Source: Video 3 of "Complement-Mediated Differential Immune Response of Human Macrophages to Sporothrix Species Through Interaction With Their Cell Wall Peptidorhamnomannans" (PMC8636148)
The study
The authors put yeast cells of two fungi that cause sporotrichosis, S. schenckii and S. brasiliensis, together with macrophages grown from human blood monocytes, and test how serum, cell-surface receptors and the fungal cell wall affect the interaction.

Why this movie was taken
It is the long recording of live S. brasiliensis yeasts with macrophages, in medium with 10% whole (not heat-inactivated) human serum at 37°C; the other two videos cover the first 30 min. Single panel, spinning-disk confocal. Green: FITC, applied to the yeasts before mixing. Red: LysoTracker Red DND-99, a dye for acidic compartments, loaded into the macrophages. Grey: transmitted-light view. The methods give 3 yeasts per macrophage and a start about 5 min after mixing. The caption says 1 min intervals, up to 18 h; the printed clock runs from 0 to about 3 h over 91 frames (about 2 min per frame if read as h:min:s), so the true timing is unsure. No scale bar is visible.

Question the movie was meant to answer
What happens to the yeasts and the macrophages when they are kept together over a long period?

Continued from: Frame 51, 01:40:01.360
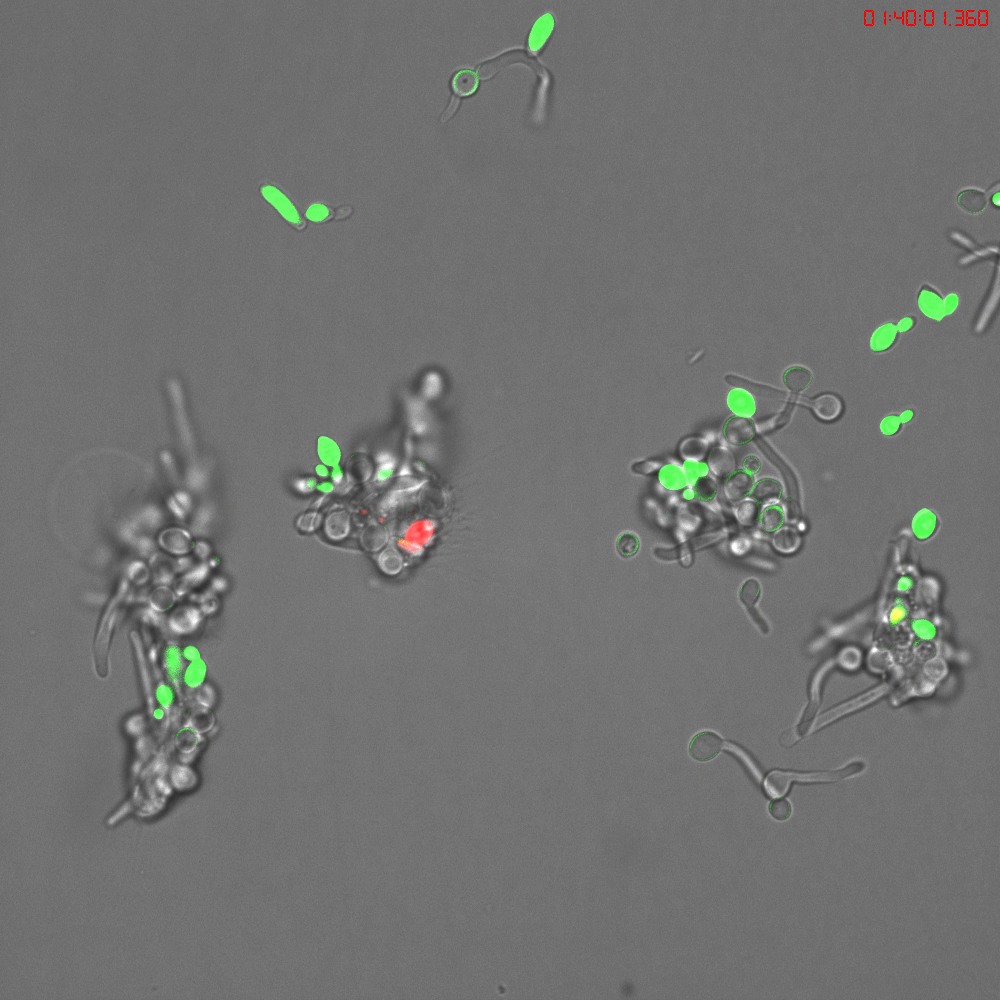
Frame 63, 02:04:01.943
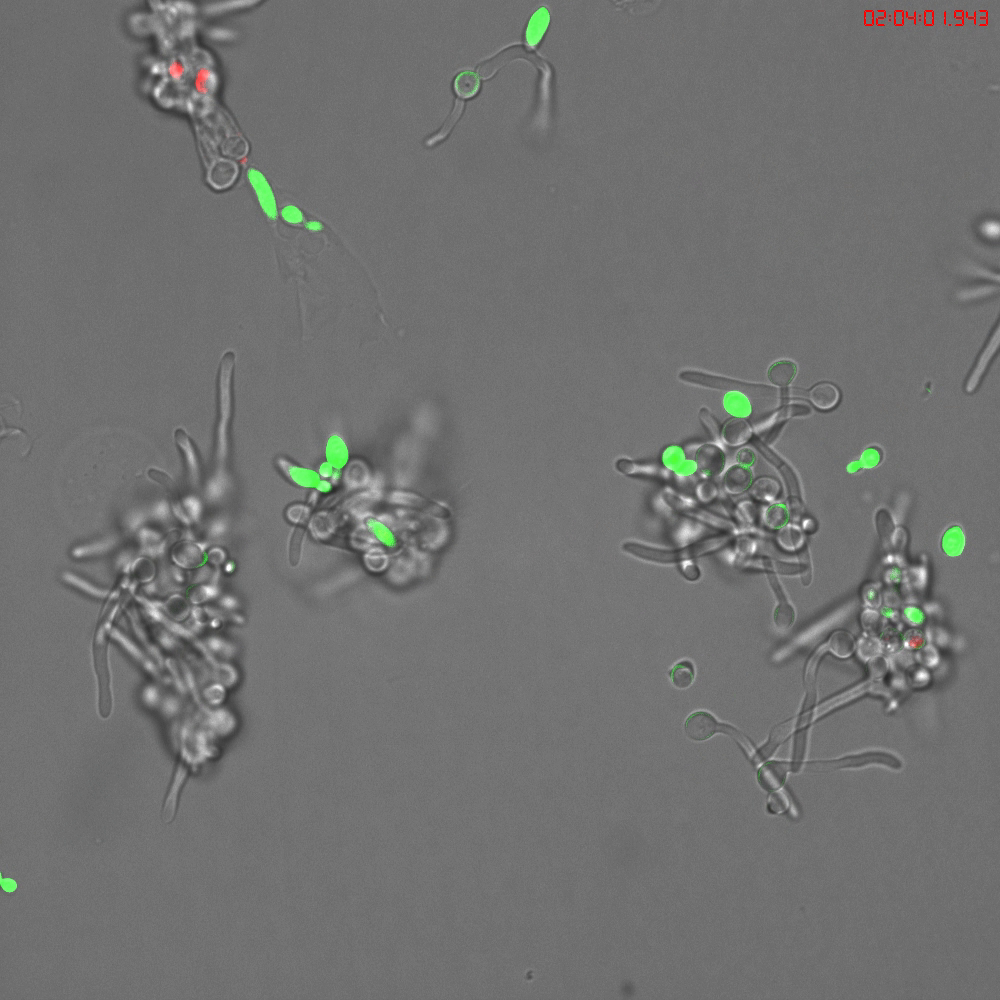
The fungus is now outgrowing its hosts, as the last acidic compartments in the long-watched macrophages fail. The central macrophage's LysoTracker-rich compartment shrinks after 01:48 and is gone by 02:00, when a FITC-bright yeast without LysoTracker appears nearby; its fine projections are also lost from view. In the right-edge cell, the double-labelled yeast persists until about 01:54, dwindles by 01:56 and leaves only weak LysoTracker in another body. Lengthening tubes could be tearing phagosomes, as hyphae of Candida albicans do in other macrophages (PMC6134096), or proton pumping could be failing. Nothing here separates the two, and cell death is not shown.

A newly arrived macrophage is still acidic, although tubes already project from its rear, and it spreads a broad, thin sheet around a FITC-filled pair, shifting it, so capture remains possible. Because this cell was outside the illuminated field, light damage or dye bleaching in the others cannot be dismissed.

Tubes radiate farther from the left-hand and right-hand clusters, where a drifting tube-bearing yeast also becomes attached. The lower-left cell's FITC bodies vanish by 01:56 as its cargo rearranges, probably by leaving focus.

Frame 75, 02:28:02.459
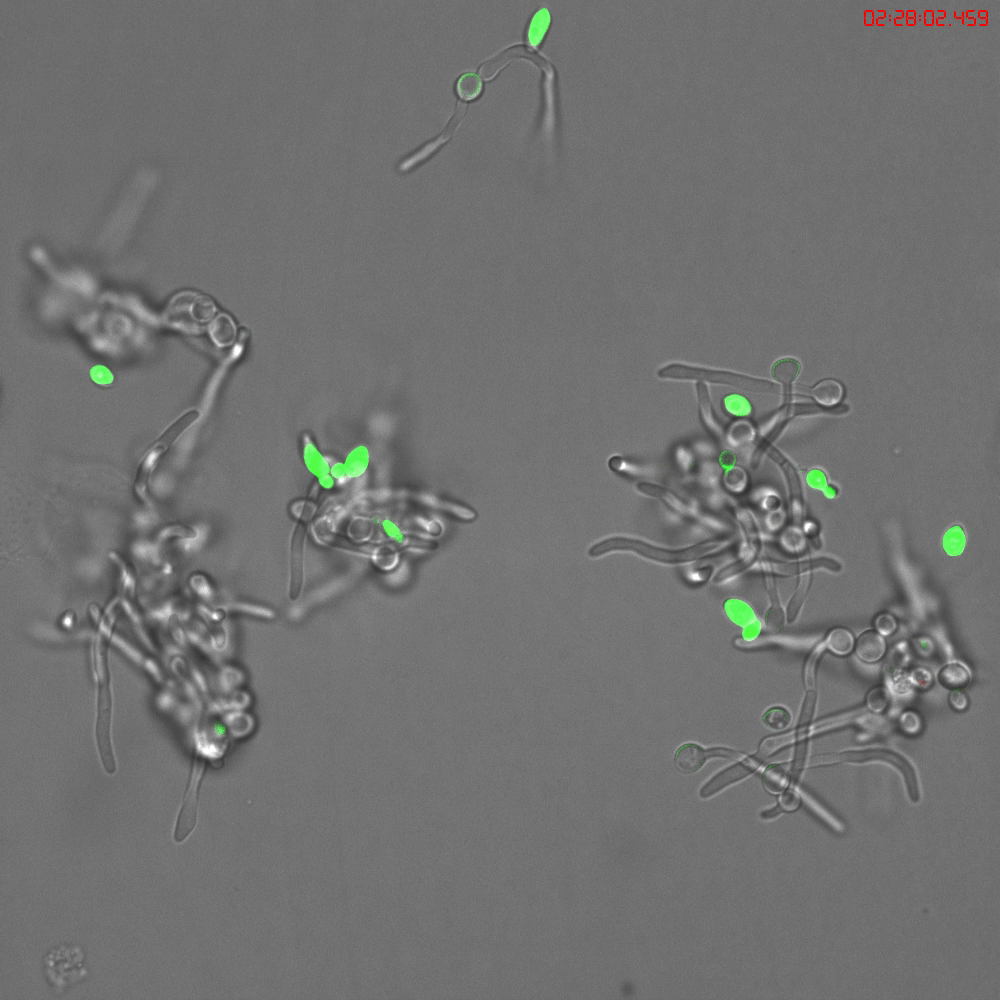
The fungus now dominates, and almost no macrophage acidity remains. The newly arrived macrophage loses both LysoTracker-rich compartments between 02:04 and 02:06 while it is still motile. Its thin sheet reaches beyond the FITC-filled chain and touches a tube of the left-hand cluster by about 02:10, then is no longer seen. Sudden loss of acidity therefore need not mean that the cell is dead. The cell body begins to leave focus over the same minutes, which could hide signal, and the loss so soon after entering the imaged field also keeps light damage plausible. The chain stays in line behind the sheet and fades by 02:16 without gaining LysoTracker, so this capture led to no detectable acidification. By 02:28 the cell's yeast-bearing end meets the tube from the left-hand cluster, so the fungus now bridges the two groups.

In the right-edge cell, the last acidic body dwindles to a trace and individual yeasts stand out, as if little intact host cell surrounds them, though death remains unproven. A drifting FITC-filled pair lodges at a tube tip there, contact without phagocytosis. Tubes lengthen on the clusters and on the free fungus, while free FITC-filled yeasts show no growth, supporting the view that they are dead.

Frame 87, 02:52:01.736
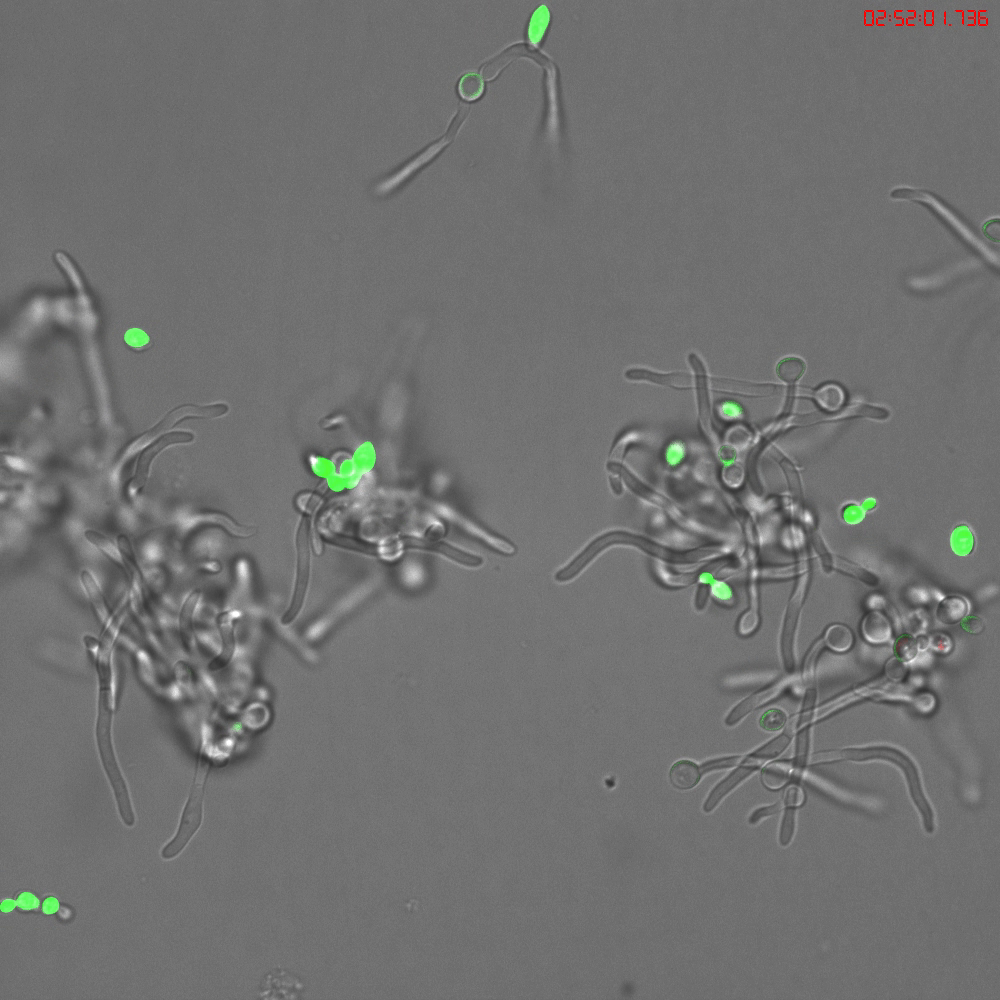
The fungus keeps growing at its tips and is knitting the host remains into tangled clusters, while no macrophage visibly ruffles, crawls or captures. Tubes on free yeasts and on all the clusters lengthen, some by roughly a yeast diameter. FITC stays on the mother-cell walls and the tubes carry almost none, as expected if new wall is laid down at the tips. In other work, Sporothrix at 37°C usually stays in the yeast form, so these filaments probably mean that the medium or serum favours a switch to hyphal growth.

The FITC-filled pair at the right-edge tube tip passes to the right-hand cluster by 02:32 and stays, while another drifts along tubes without engulfment: passive sticking, not phagocytosis. The right-edge cluster rolls between 02:48 and 02:52, hiding a FITC body and showing faint LysoTracker again in two small bodies. This is probably residual dye or acidity returning to focus, not recovery. FITC-filled yeasts still do not grow.

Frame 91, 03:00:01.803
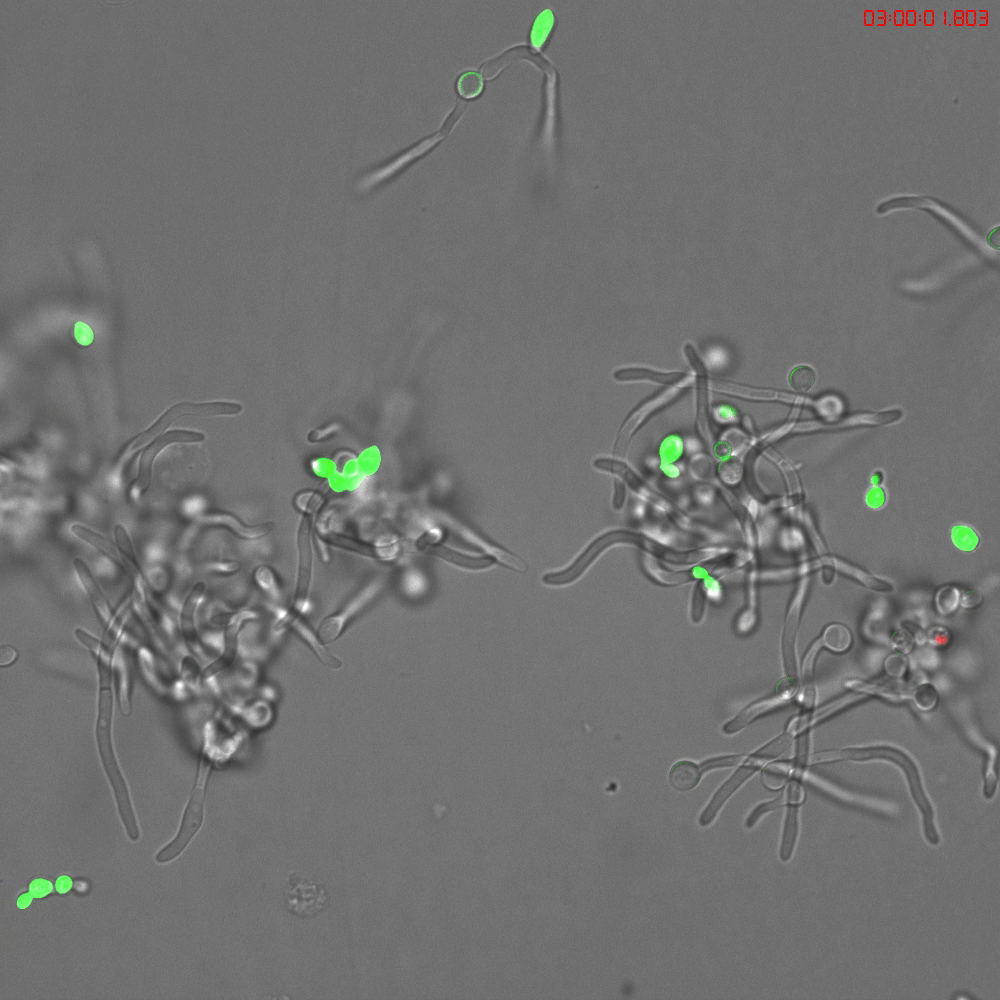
By the end of the recording, the fungus has escaped macrophage control: tubes keep lengthening at their tips, while no visible macrophage ruffles, crawls or captures. Extension is modest but steady on the upper free fungus and on all the clusters. FITC remains on the mother walls, not the new tubes, so tip growth continues.

In the right-edge cluster, one yeast-sized body shows strong LysoTracker by 02:54, as the cluster finishes rolling, and keeps it, somewhat weaker, to 03:00. It may be a surviving acidic phagosome, or dye held inside the yeast itself, such as in its vacuole; its abrupt appearance still suggests a return to focus rather than renewed acidification. No neighbouring body follows.

Free FITC-filled yeasts tumble close to the tubes without being engulfed or growing. The macrophages' early capture and acidification therefore slowed nothing lasting that this movie can show, though it proves neither how they failed nor that they died, and light damage remains possible.

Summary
Human macrophages bind yeasts, engulf them by actin-driven membrane movements and fuse the phagosomes with lysosomes; FITC marks the yeast and LysoTracker the acidic compartments. At clock 0, several macrophages are already packed with yeasts. Until about 01:28 they catch more, both drifting yeasts and ones reached with ruffles, and many FITC-labelled bodies gain LysoTracker within minutes, although some stay unacidified. Attached yeasts can also be lost.

The fungus grows almost from the start: one stationary yeast's daughter lengthens from about three-quarters to two mother-cell diameters by 00:34. Narrow outgrowths appear on other free yeasts from 00:22–00:26 and become tubes by 00:46–00:58, including tubes projecting from macrophages. LysoTracker fluctuates in the central macrophages, a large bleb swells from the far-left cell from 01:22, and the lower-left cell's LysoTracker disappears at 01:32–01:34. A newcomer loses its signal at 02:04–02:06, after which almost none is left anywhere. The last macrophage sheet is seen at about 02:10. By 03:00, long fungal filaments radiate from tangled clusters, FITC remaining on the mother-cell walls. FITC-filled free yeasts, probably dead, do not grow. Focus changes complicate individual losses, and the true duration is uncertain.

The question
The movie answers partly. The fungal outcome is clear: S. brasiliensis survives the encounter, switches to filamentous growth and overgrows the macrophage clusters (compare 00:34, 00:58, 01:40 and 03:00). The macrophages first capture and acidify yeasts (00:34, 00:58), then lose LysoTracker signal and visible motility (01:24–02:12).

Macrophage death is likely but not shown, because there is no death marker and the clusters leave focus; the newcomer still spreads a sheet after its signal is gone. Hyphae of Candida albicans stretch and tear phagosomes, first reversibly and then for good (PMC6134096), which would fit the fluctuation and later loss here. This movie does not establish that cause: one macrophage stays acidic for about an hour with a tube projecting from it, and light damage and dye loss remain possible. Nor does it show whether fully engulfed yeasts produce the tubes. It has no yeast-free control or serum comparison, and its clock disagrees with the caption.

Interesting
First, yeasts form filaments at 37°C, a temperature that usually favours yeast growth (PMC8948913). Medium or serum may trigger the switch, since free yeasts also make tubes. The filaments are certain, the cause is not. Test: grow yeasts without macrophages, varying serum, medium and measured temperature.

Second, LysoTracker overlaps mainly with FITC-filled yeasts and fills their bodies, while many wall-labelled or unlabelled ones inside macrophages lack obvious signal. In Candida albicans, phagosomes holding dead yeasts acidify faster and more often than those holding live ones, and the dye penetrates the dead cells (PMC4324242); the same may hold here. In one companion recording, LysoTracker also forms rims around unfilled yeasts, so the pattern is not absolute. Confidence is moderate. Test: mix live and killed yeasts carrying distinct pH-insensitive labels, and measure phagosome pH ratiometrically in three dimensions.

Third, the lower-left macrophage loses nearly all LysoTracker within one frame interval (01:32–01:34), about ten minutes after a bleb starts to swell on its neighbour. This suggests whole-cell failure rather than separately leaking phagosomes, although its rear yeasts leave view at the same moment. The loss is clear, its mechanism is not. Test: add galectin-3 and membrane-permeability reporters, with yeast-free, killed-yeast and low-light controls.

